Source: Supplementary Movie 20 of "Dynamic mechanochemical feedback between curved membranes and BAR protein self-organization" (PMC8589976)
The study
The authors make a fluorescent supported lipid bilayer on a thin PDMS sheet, raise curved membrane structures from it by stretch and release or by osmotic shock, add the N-BAR protein Amphiphysin, and film what happens to these structures. They compare the films with a physical model.

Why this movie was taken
It belongs to the tests on shallow spherical caps, made by a hypo-osmotic shock (buffer mixed with de-ionized water) and so pressurized and under tension. There are no cells. Amphiphysin is then injected; the matching figure gives 2.5 µM. The hexagon is the bilayer area; outside it is a lipid monolayer. Two channels are shown side by side in grey: by the layout of the companion movies, left is the lipid dye (rhodamine) and right is fluorescent Amphiphysin (Alexa 488), but this movie's own panel labels were not available. Green and magenta boxes are enlarged in the insets. Spinning disk confocal; the printed clock runs from 0 to 199 s, about one frame per second; when injection occurs relative to 0 s is not stated. Scale bar 5 µm.

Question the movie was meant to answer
What happens, if anything, to the pressurized caps and the surrounding bilayer during exposure to this concentration of Amphiphysin?

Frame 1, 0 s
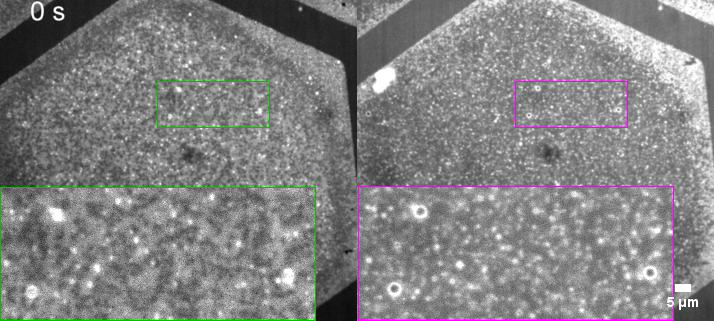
This is a cell-free system: a fluid lipid bilayer rests on a hexagonal patch of PDMS, bordered by monolayer that is dimmer in both channels. The hypo-osmotic shock drives water into the thin gap beneath the bilayer, raising shallow, pressurized caps whose membrane is under tension. Amphiphysin dimerizes into a crescent with amphipathic helices that insert into the lipid. In other work it senses curvature at low coverage and, when crowded, aligns and bends membrane into tubes, while membrane tension weakens the assembly of related N-BAR proteins (PMC4455092). The experiment therefore asks which wins on the caps, and whether the surrounding bilayer also changes.

At 0 s the bilayer is continuous and densely dotted with small lipid-bright spots, probably small caps or other protrusions too small to resolve. Three larger caps, whose protein rings are about 1.3 µm across, stand in the enlarged area. In the presumed Amphiphysin channel they are crisp rings with dark centres, whereas their lipid signal is more filled and blurred. That difference argues against simple dye bleed-through and suggests that protein is already bound, both on the caps and across the bilayer, so 0 s is probably not a protein-free baseline. The rings could reflect enrichment at the cap rim or an optical section through its wall. No tubes are resolved. The saturated body near the border has no lipid counterpart, so it is probably a protein aggregate. A dark patch in the bilayer below the enlarged area is present in both channels, and in the protein channel it is darker than nearby monolayer, so it is probably a shadow from debris and not a membrane hole.

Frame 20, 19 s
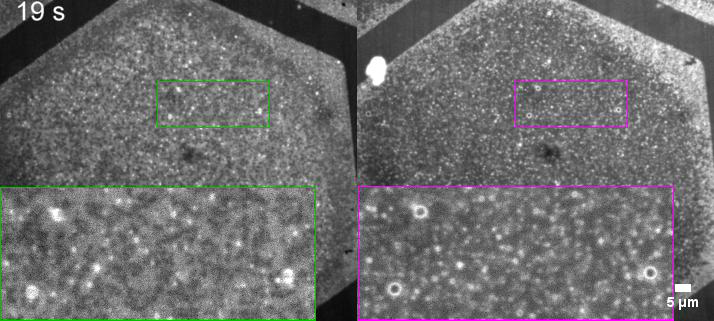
The pressurized caps hold their shape over these 19 s. All three stay in place as closed, round rings of presumed Amphiphysin, with no tube, bud or collapse, so any bound protein has not visibly overcome the pressure and tension that keep the membrane taut. The rings stand out slightly more because a diffuse background fades: the protein-channel signal drops by the same amount over the bilayer and over the bordering monolayer, while the difference between them changes little. That is loss of haze, perhaps from protein in solution, and not redistribution of protein toward curved membrane.

Many small spots in the surrounding bilayer also keep their positions. This suggests anchored protrusions rather than protein clusters diffusing freely in the fluid membrane, and none has visibly elongated into a tube.

The large saturated body near the border turns and shifts along it, still without a matching lipid signal. It behaves like a loosely attached protein aggregate, and its motion is unrelated to membrane reshaping.

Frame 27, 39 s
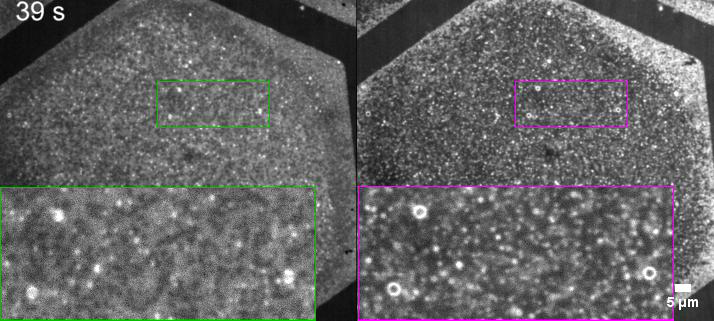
The pressurized caps keep their shape across a break in the recording, between 23 and 37 s, while membrane-bound signal in the presumed Amphiphysin channel steps up. Bilayer contrast over the monolayer border rises by roughly half, whereas the border itself gets darker and the lipid contrast stays level. More bound protein could do this, but so could a change of exposure together with fresh buffer clearing haze; the large aggregate vanishes across the break as if flushed away. The cap rings do not gain more than the bilayer around them, so there is no sign of preferential recruitment to curvature. The diffuse background then keeps fading between 37 and 39 s, which sharpens the contrast without any recruitment.

All three caps remain closed and round. Their rings are slightly narrower, with less empty centres, most simply because the focal plane now cuts the domes a little higher. No tubes emerge from them or from the anchored spots around them, so pressure and tension still appear to resist protein-driven bending, even if coverage has increased.

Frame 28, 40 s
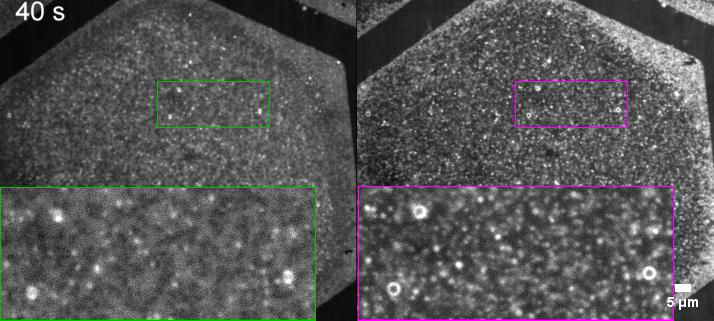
The system does not visibly change over this second. All three pressurized caps remain closed, round rings of presumed Amphiphysin of the same diameter, with no bud or tube emerging. Any protein gained across the earlier break has therefore not yet destabilized them, though one second is too short to show that pressure and tension will hold.

The surrounding bilayer seems to contain two kinds of spot. The brightest stay in place, as expected of anchored protrusions, while the fainter texture between them partly rearranges. Those weak spots could be small protein-bound membrane fluctuations or mobile clusters, but camera noise and small focus changes could look the same, so I would not count their brightening or apparent elongation as tube growth. The lipid signal dims slightly too, more likely from bleaching or illumination than from membrane loss, since the bilayer remains continuous.

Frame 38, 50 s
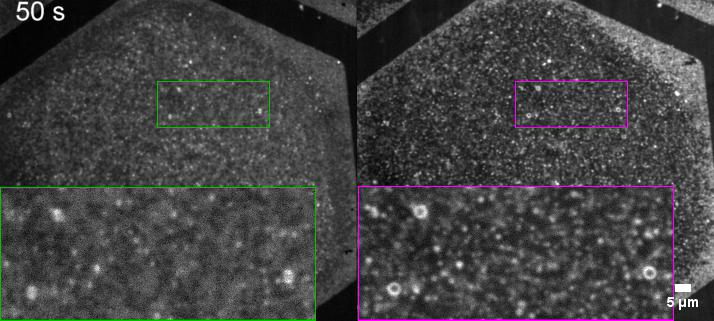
The system now receives a protein dose: the movie's own caption marks Amphiphysin injection from about 42 to 47 s, yet the membrane gives no clear response by 50 s. The three pressurized caps stay closed and similar in diameter, and the brightest anchored spots hold position. The weaker spots between them keep flickering, and a few look briefly elongated, but this is no more than the flicker seen before injection.

Neither channel brightens; both dim slightly, probably from bleaching or focus. Newly injected protein must still mix, reach the surface, bind and crowd before it could bend the membrane, so a lag is expected.

The caption shows that the protein gain across the earlier break was not this injection. It does not make the earlier frames protein-free: in companion films of this study the protein channel shows no membrane or caps before the first injection, whereas here it showed sharp cap rings from the start. Some Amphiphysin, perhaps from an earlier and lower dose, was therefore probably bound already, and the stability before 42 s is a baseline at lower exposure, not without protein.

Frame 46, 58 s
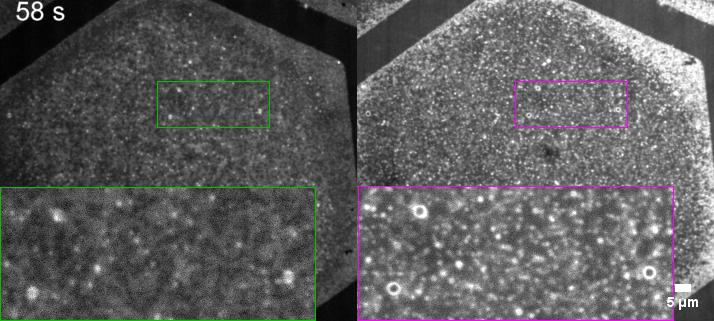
The injected Amphiphysin now probably washes over the membrane, about fifteen seconds after injection began. The protein channel is flat through 56 s, jumps at 57 s and peaks at 58 s, while the lipid signal changes much less. But the jump is nearly the same over the bilayer interior and over the bordering monolayer, and the contrast between them grows only slightly, with a somewhat larger gain in the bright corner band. Most of the new signal is therefore a haze of protein in solution, not protein freshly bound to bilayer. A uniform flash of the same kind follows injection in companion films. Some binding may be hidden beneath it.

All three caps remain closed, with unchanged diameters and no resolved tubes. Their rings look crisper and their centres darker than a few seconds before, and nearby spots sharpen with them, so a small focus change contributes and preferential recruitment to curvature cannot be claimed.

The dark patch outside the enlarged area stands out again against the haze. It was present in both channels from the start, so it is a fixed shadow or blemish, not a protein-poor site created by the injection.

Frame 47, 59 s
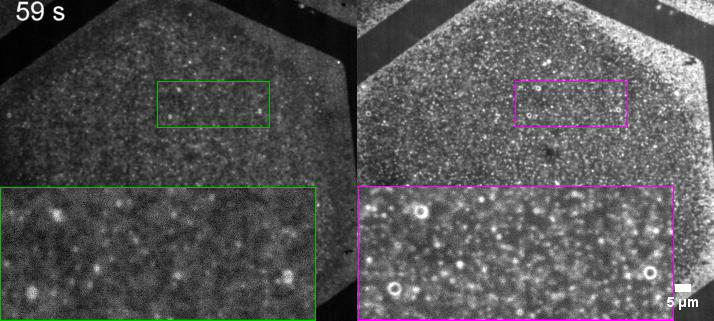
The membrane does not visibly change shape over this second, and the haze of newly injected Amphiphysin begins to thin: the protein signal falls by a similar amount over the bilayer and over the bordering monolayer. The three pressurized caps remain closed rings with dark centres and, within resolution, the same diameters, with no bud or tube on their rims. Protein that has just reached the surface is therefore not yet reshaping them, either because too little has bound or ordered, or because pressure and tension keep the caps taut. One second cannot separate those possibilities.

The brightest protrusions keep their places beside the caps, while the fainter spots between them flicker. With more protein present, these could be mobile clusters or small membrane undulations, but the turnover looks like that seen before injection, so it is not evidence of tubulation. The dark patch persists unchanged, as expected of a shadow, and gives no sign of membrane loss.

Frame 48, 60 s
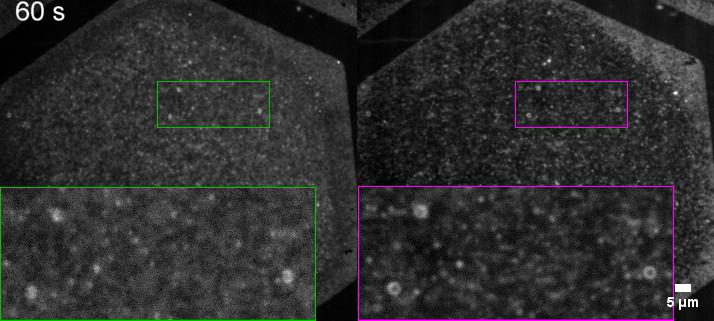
A long membrane tube has now come into view at the edge of the bilayer. It was not visible at 59 s; at 60 s a thin, nearly straight, Amphiphysin-bearing line runs from the bilayer edge across the monolayer border and out of the imaged area, at least about 20 µm long. A straight, tethered line just after the injection suggests a tube drawn out or swept in by flow and coated with protein. Growth driven by Amphiphysin is possible, but the abrupt appearance cannot show it, because haze and focus could have hidden the tube before.

Amphiphysin has probably not left the membrane, although its signal falls abruptly in the same second over bilayer, caps and border together. The loss of solution haze explains part of the drop, and the lipid dye dims as well while the rings blur, so focus or exposure also changed. Intensities before and after this step cannot be compared.

The three pressurized caps remain in place, closed and similar in diameter, with no bud or tube. The hexagon's corner still stands out over the interior, as it did from the start. The dark patch fades with the haze, which fits a shadow.

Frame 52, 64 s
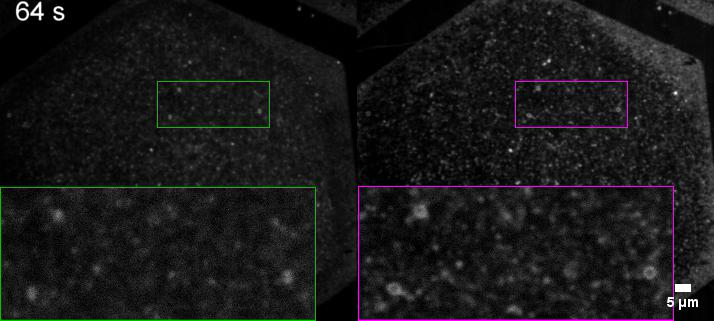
The pressurized caps remain closed, and the tube at the bilayer edge persists, still straight, tethered to the bilayer edge and carrying Amphiphysin through 64 s. At 63–64 s the lower-left cap seems to gain a short extension on its rim and the upper-left cap looks less round, while the right-hand cap stays a clean ring. Similar streaks and spots touched the caps before the protein arrived, and the whole image is dim and defocused here, with filled ring centres, so these are more likely passing or neighbouring spots than nascent tubes. They would need to persist or lengthen to count.

In the bilayer outside the enlarged area, a compact spot appears at 61 s and remains through 64 s, clear in both channels, jittering about its site. It could be a vesicle settling from solution or membrane gathered into a bud or an upright tubule. Weaker streaks nearby still come and go.

The lipid dye and the Amphiphysin signal dim together across bilayer and border, more likely from illumination, focus or display than from membrane loss.

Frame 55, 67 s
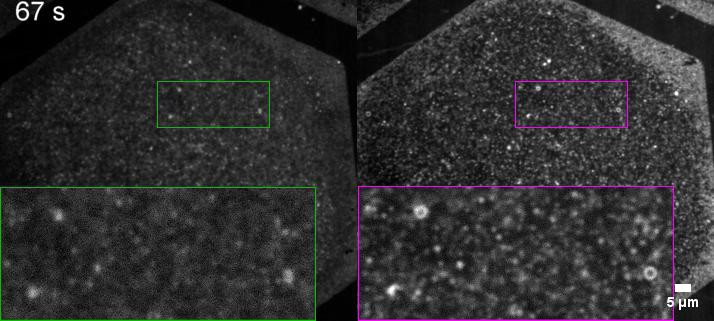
The lower-left cap gives way first, within a single second. It is a closed Amphiphysin ring at 66 s; at 67 s the ring has gone and a bright, crescent-shaped patch lies on one side of the site, while its lipid spot shrinks toward the same side. Protein may be clustering as part of the dome folds, or the cap may have lost pressure first; a protein aggregate landing there would look similar, and this is a single frame.

The other two caps return to clean rings, so the distortions at 63–64 s did not grow into tubes.

From 65 to 67 s both channels recover from the dim interval, and bilayer contrast rises by about the same factor in lipid and in Amphiphysin. Returning focus or illumination explains this, so it is not evidence of further binding. The tube at the bilayer edge stays extended across the border, its signal recovering too. On the bilayer itself the spots remain mostly round, with no tube network.

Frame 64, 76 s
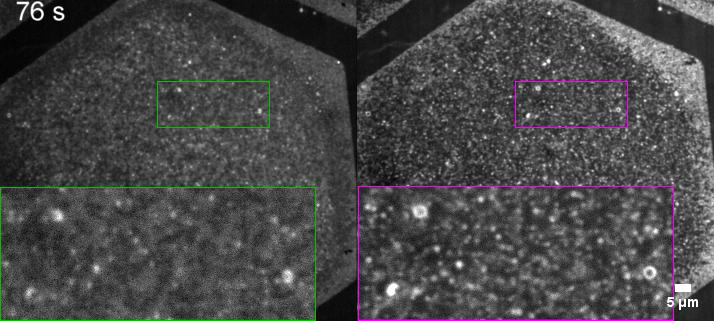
The lower-left cap has changed lastingly, while its two neighbours have not. Its closed Amphiphysin ring does not return: the bright, crescent-like patch that appeared at 67 s stays there in every frame through 76 s. The same cap's lipid spot becomes smaller and weaker relative to the surrounding bilayer. Protein may therefore be crowding on one side as the cap loses height or membrane drains away. An aggregate stuck to the cap would also explain the patch, but less readily the lipid change. No tube is resolved there.

The other two caps keep dark centres and similar diameters; the upper-left ring only flickers in evenness. If the first cap is being remodelled, small differences in pressure, tension or local coverage could make it yield earlier.

The long tube at the bilayer edge shows faint lipid as well as Amphiphysin from about 68 s, which supports membrane and not a bare protein fibre. It stays pulled out until about 72 s, then begins to bend and wave by 75–76 s, as a flexible tube would when flow dies down. In the surrounding bilayer, short lines still come and go and are not established tubes.

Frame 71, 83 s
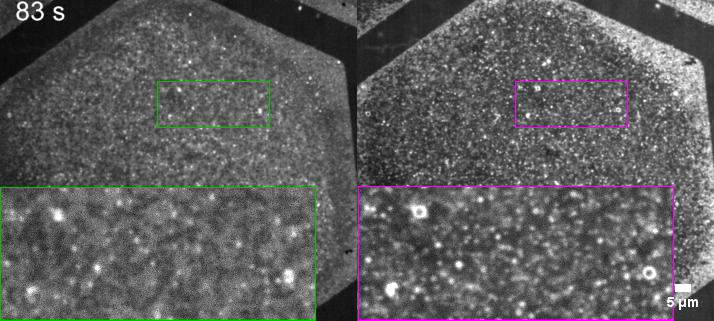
Two of the three pressurized caps still keep their shape, and the remodelled one stays remodelled. The lower-left cap holds its bright, lopsided Amphiphysin patch, which fills out somewhat, and does not recover a closed ring. Its lipid spot persists and is about as strong relative to the bilayer as at 76 s, so the loss of lipid signal was not continuing steadily; local protein crowding or an attached aggregate both remain possible. The right-hand cap stays a clean ring, and the upper-left one stays closed despite slight unevenness.

Both channels brighten over this interval, the lipid dye more than Amphiphysin, and the monolayer border rises too. Illumination, focus or haze explains that, so it does not show further accumulation of protein on flat membrane.

The tube at the bilayer edge is now slack: it waves and changes curvature from frame to frame while its attachment at the edge persists. The dark patch becomes clearer as the haze rises, in both channels, which again fits a shadow. Short streaks elsewhere still come and go, so a tube network is not established.

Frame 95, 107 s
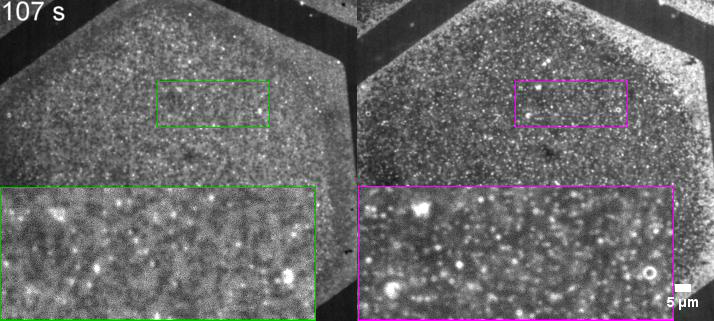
A second pressurized cap now gives way, again within a second. The upper-left cap keeps its Amphiphysin ring until 96 s; at 97 s the dark centre has filled, leaving a bright, irregular patch with blunt projections that persists to 107 s, while its lipid spot spreads and weakens. The lower-left cap keeps its patch, and its lipid spot is now barely distinguishable.

The same abrupt change at two caps makes chance landing of aggregates, which I had allowed for, less likely. Probably protein crowds until the taut cap becomes unstable, or the cap leaks and loses tension, letting Amphiphysin fold the slack membrane into buds or short tubes too small to resolve. The right-hand cap stays a clean ring, so the threshold is local.

The long tube at the bilayer edge keeps waving, draws close to the edge around 100–106 s and is not seen at 107 s. It may have retracted, collapsed onto the bilayer or left the focal plane. The dark patch does not enlarge, so there is no sign of membrane loss there. Elsewhere, spots and short streaks still form no tube network.

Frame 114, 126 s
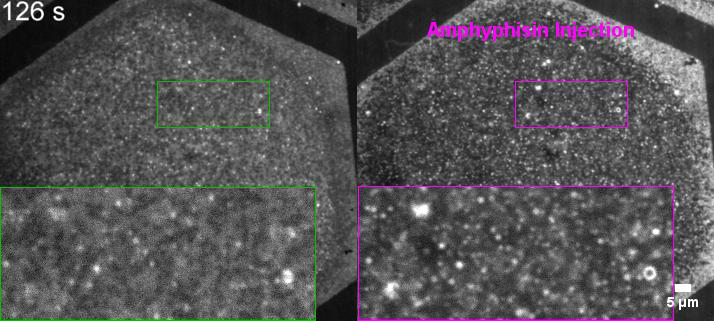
Another cap gives way, this one outside the enlarged area near the far-left edge of the bilayer. Its Amphiphysin ring still has a dark centre at 115 s but is a filled bright spot at 116 s, and its lipid spot shrinks by 117 s without losing its brightness. This repeats the sudden sequence at the two earlier caps, which supports a local threshold: protein probably crowds on each taut cap, or pressure leaks out, until the dome abruptly folds into compact structures too small to resolve.

The two remodelled caps do not reinflate. They keep their irregular Amphiphysin patches with weak lipid signal, while the right-hand cap remains a closed ring of the same size.

The caption marks a second Amphiphysin injection from about 120 s. The far-left cap collapsed before that, so the new dose did not cause it. Both channels dim afterwards, probably from bleaching or focus, with no wave of binding yet. A faint, waving thread reappears beside the bilayer edge at about 124–126 s, perhaps the earlier tube stirred back into focus by the new flow. The dark patch stays unchanged, and no tube network appears on the bilayer.

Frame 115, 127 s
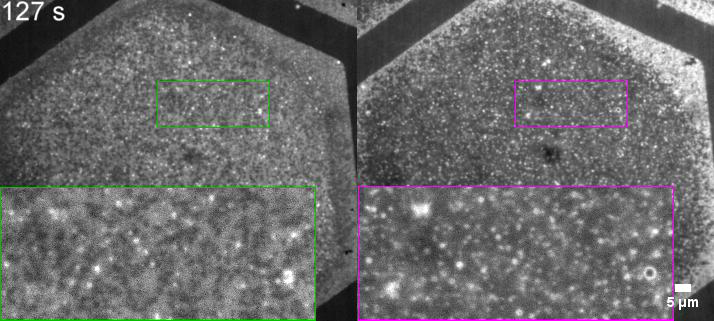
The second injection may now be adding haze, but no new binding to the bilayer can be shown, about seven seconds after it began. The Amphiphysin signal rises within this second by about the same amount over the bilayer and over the bordering monolayer, so the contrast of the bilayer does not increase and the small protrusions merely stand out less. That is what protein in solution, or stray light, would give. The lipid channel brightens too, so a change of illumination or display contributes, and one frame cannot separate these.

The caps do not change with it. The right-hand cap remains a closed ring of the same diameter, and the two remodelled caps in the enlarged area keep their irregular, protein-rich patches without reinflating or sending out tubes.

The dark patch becomes darker against the brighter surroundings, as it did during the first haze, and is now darker than the nearby monolayer. A shadow in front of the fluorescent background explains that; it does not show a gap in the membrane or that one grew.

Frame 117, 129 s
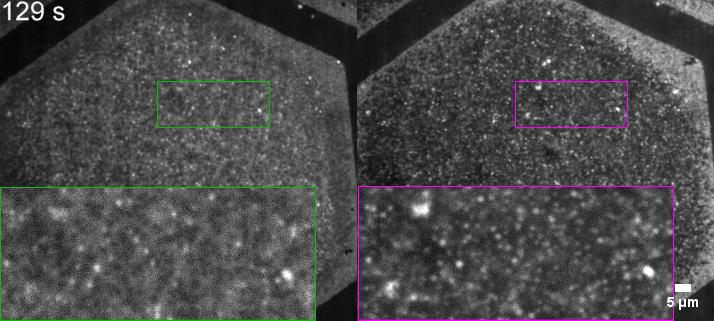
The last intact cap in the enlarged area gives way within about a second. The right-hand cap is still a clean Amphiphysin ring with a dark centre at 128 s, but by 129 s it is a filled, slightly elongated spot. Its lipid signal contracts into a similarly compact, tilted shape. The spot outshines the former ring even as both channels dim and blur around it, so a focus change alone does not explain it.

Such speed after a long stable phase again suggests a snap-like instability: the taut dome probably loses pressure or exceeds a local coverage limit, and protein-coated membrane folds into a compact bud or short tubule too small to resolve. The second injection could have contributed through extra protein or flow, but the earlier caps failed without it.

The two earlier remodelled caps keep their patches. The dark patch loses contrast as the haze falls, as a shadow would.

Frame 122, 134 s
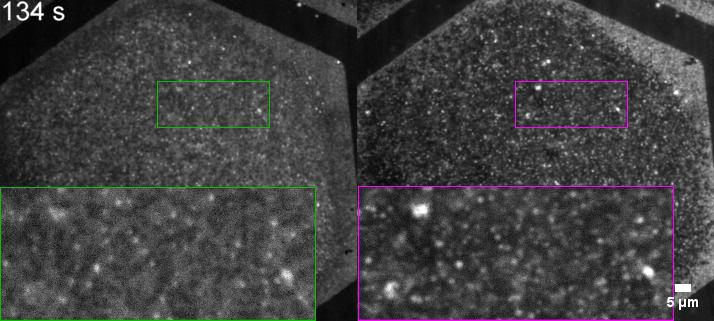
The third cap's collapse holds, so it was a real and apparently one-way transition, not a single-frame blur. From 129 to 134 s its Amphiphysin stays in a compact, slightly elongated spot with the same tilt, and no dark centre returns. Its lipid remains at the same site but looks fainter and less sharply defined by 134 s. After the snap, the folded membrane is probably stabilized by its protein coat, and the lost pressure leaves nothing to push the dome up again. No tube grows from it, nor from the two earlier patches, so the remodelled membrane seems to settle quickly into a compact form.

The second injection still gives no sustained binding signal. Amphiphysin brightness rises across the bilayer around 130–132 s, then falls by 134 s, too briefly to separate from focus or illumination changes. The surrounding protrusions remain punctate, and the weak spots still shift without joining into tubes.

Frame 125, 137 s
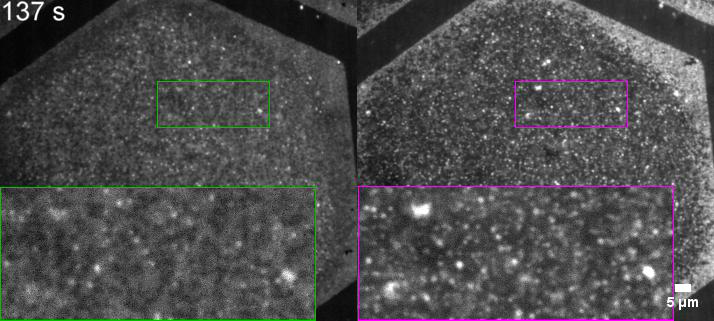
The remodelled membrane does not change, and no new Amphiphysin binding can be shown. Both channels dip at 135–136 s, with blur, and recover together: by 137 s lipid and Amphiphysin both exceed their 134 s levels. Amphiphysin starts to recover one frame before lipid, but its contrast between bilayer and the bordering monolayer only returns to where it stood at 130–132 s, and the border brightens too. Focus or illumination explains this more simply than protein arriving from the second injection. The dense band along the hexagon's edge and corner regains its brightness with the rest, and was already brighter at 0 s.

The three collapsed caps in the enlarged area brighten in Amphiphysin with the recovering image but remain compact at their sites, with no reinflation or growing tubes. The small protrusions also brighten yet stay punctate. No further reshaping accompanies the second dose in these seconds, either because the available sites are already coated or because too little protein has reached the surface. The dark patch is clearer again as the image recovers and has not enlarged.

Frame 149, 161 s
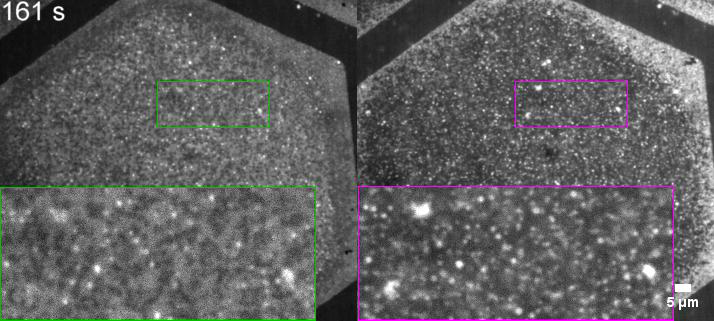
The remodelled membrane has largely settled: over these 24 s no cap reinflates or sends out a long tube. The three collapsed caps in the enlarged area remain as compact, Amphiphysin-rich bodies. The right-hand one broadens slightly and, by about 150 s, shows a faint tail on one side in lipid as well as Amphiphysin, perhaps a short bud or tubule near the limit of resolution. Lipid stays clear there and lies as a diffuse, two-limbed patch at the upper-left site. The folded state therefore persists well after the snap, probably because the pressure is gone and bound protein holds the curvature.

Many small protrusions between them, including moderately bright ones, also stay at the same sites throughout. This suggests that more of them are anchored than my notes on shifting spots implied. A few seem to line up in short rows, but none lengthens into a clear tube.

The lipid dye brightens while the contrast of Amphiphysin on the bilayer does not rise, so the second injection still gives no detectable binding. Coverage may be near saturation, although bleaching could hide a slow gain. The dark patch persists without enlarging, as a fixed shadow would.

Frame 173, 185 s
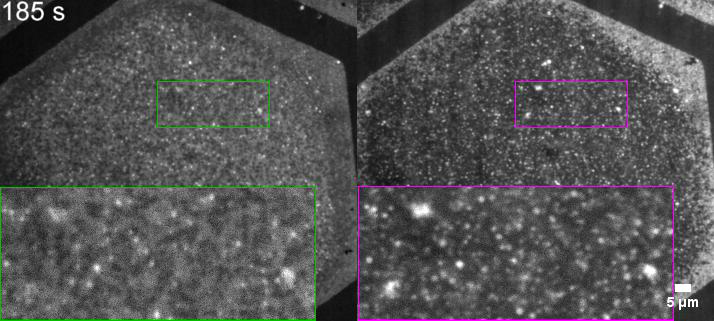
The remodelled membrane stays at rest: over these 24 s no cap reinflates and no tube grows. The three collapsed caps in the enlarged area keep their sites as compact Amphiphysin-rich bodies. The upper-left one loses its small projections and looks blockier after about 170 s, but this is close to the resolution limit and could be slight blurring. Lipid remains clear at the right-hand site and as a diffuse spot at the upper-left one, so these bodies probably still contain folded membrane and are not protein aggregates alone.

Amphiphysin signal over the interior drifts down gently while the smoother band near the hexagon's corner stays bright, and the lipid dye dims too. Bleaching explains this more simply than unbinding, and any further binding from the second injection is too small to show. The brighter anchored protrusions persist without merging or lengthening. The dark patch does not spread, so nothing suggests progressive membrane loss.

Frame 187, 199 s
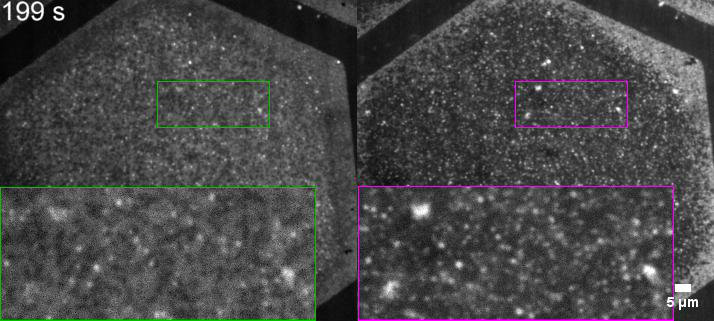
The remodelled membrane remains essentially at rest to the end of the recording: none of the three collapsed caps in the enlarged area reinflates, and all stay at their sites as compact, Amphiphysin-rich bodies. The right-hand one keeps the faint tail it has carried since about 150 s, along the tilt it took on collapse. This could be a short protein-coated tubule or bud held out from the membrane, but it does not lengthen and is close to the resolution limit. Lipid is still visible there and, more diffusely, at the upper-left site, so membrane persists in these bodies.

The brighter anchored protrusions hold position while the weaker spots flicker, and the dark patch neither closes nor spreads. Both channels dim slightly, most simply by bleaching.

Overall, the pressurized caps resisted for seconds to more than a minute after the injected protein arrived, then collapsed one by one, each within about a second. None grew a long tube, although one long, flexible tube was seen for a time at the bilayer's edge. Tension and pressure probably delay remodelling, but whether Amphiphysin crowding or leakage triggers each collapse remains unresolved, since no protein-free control is shown.

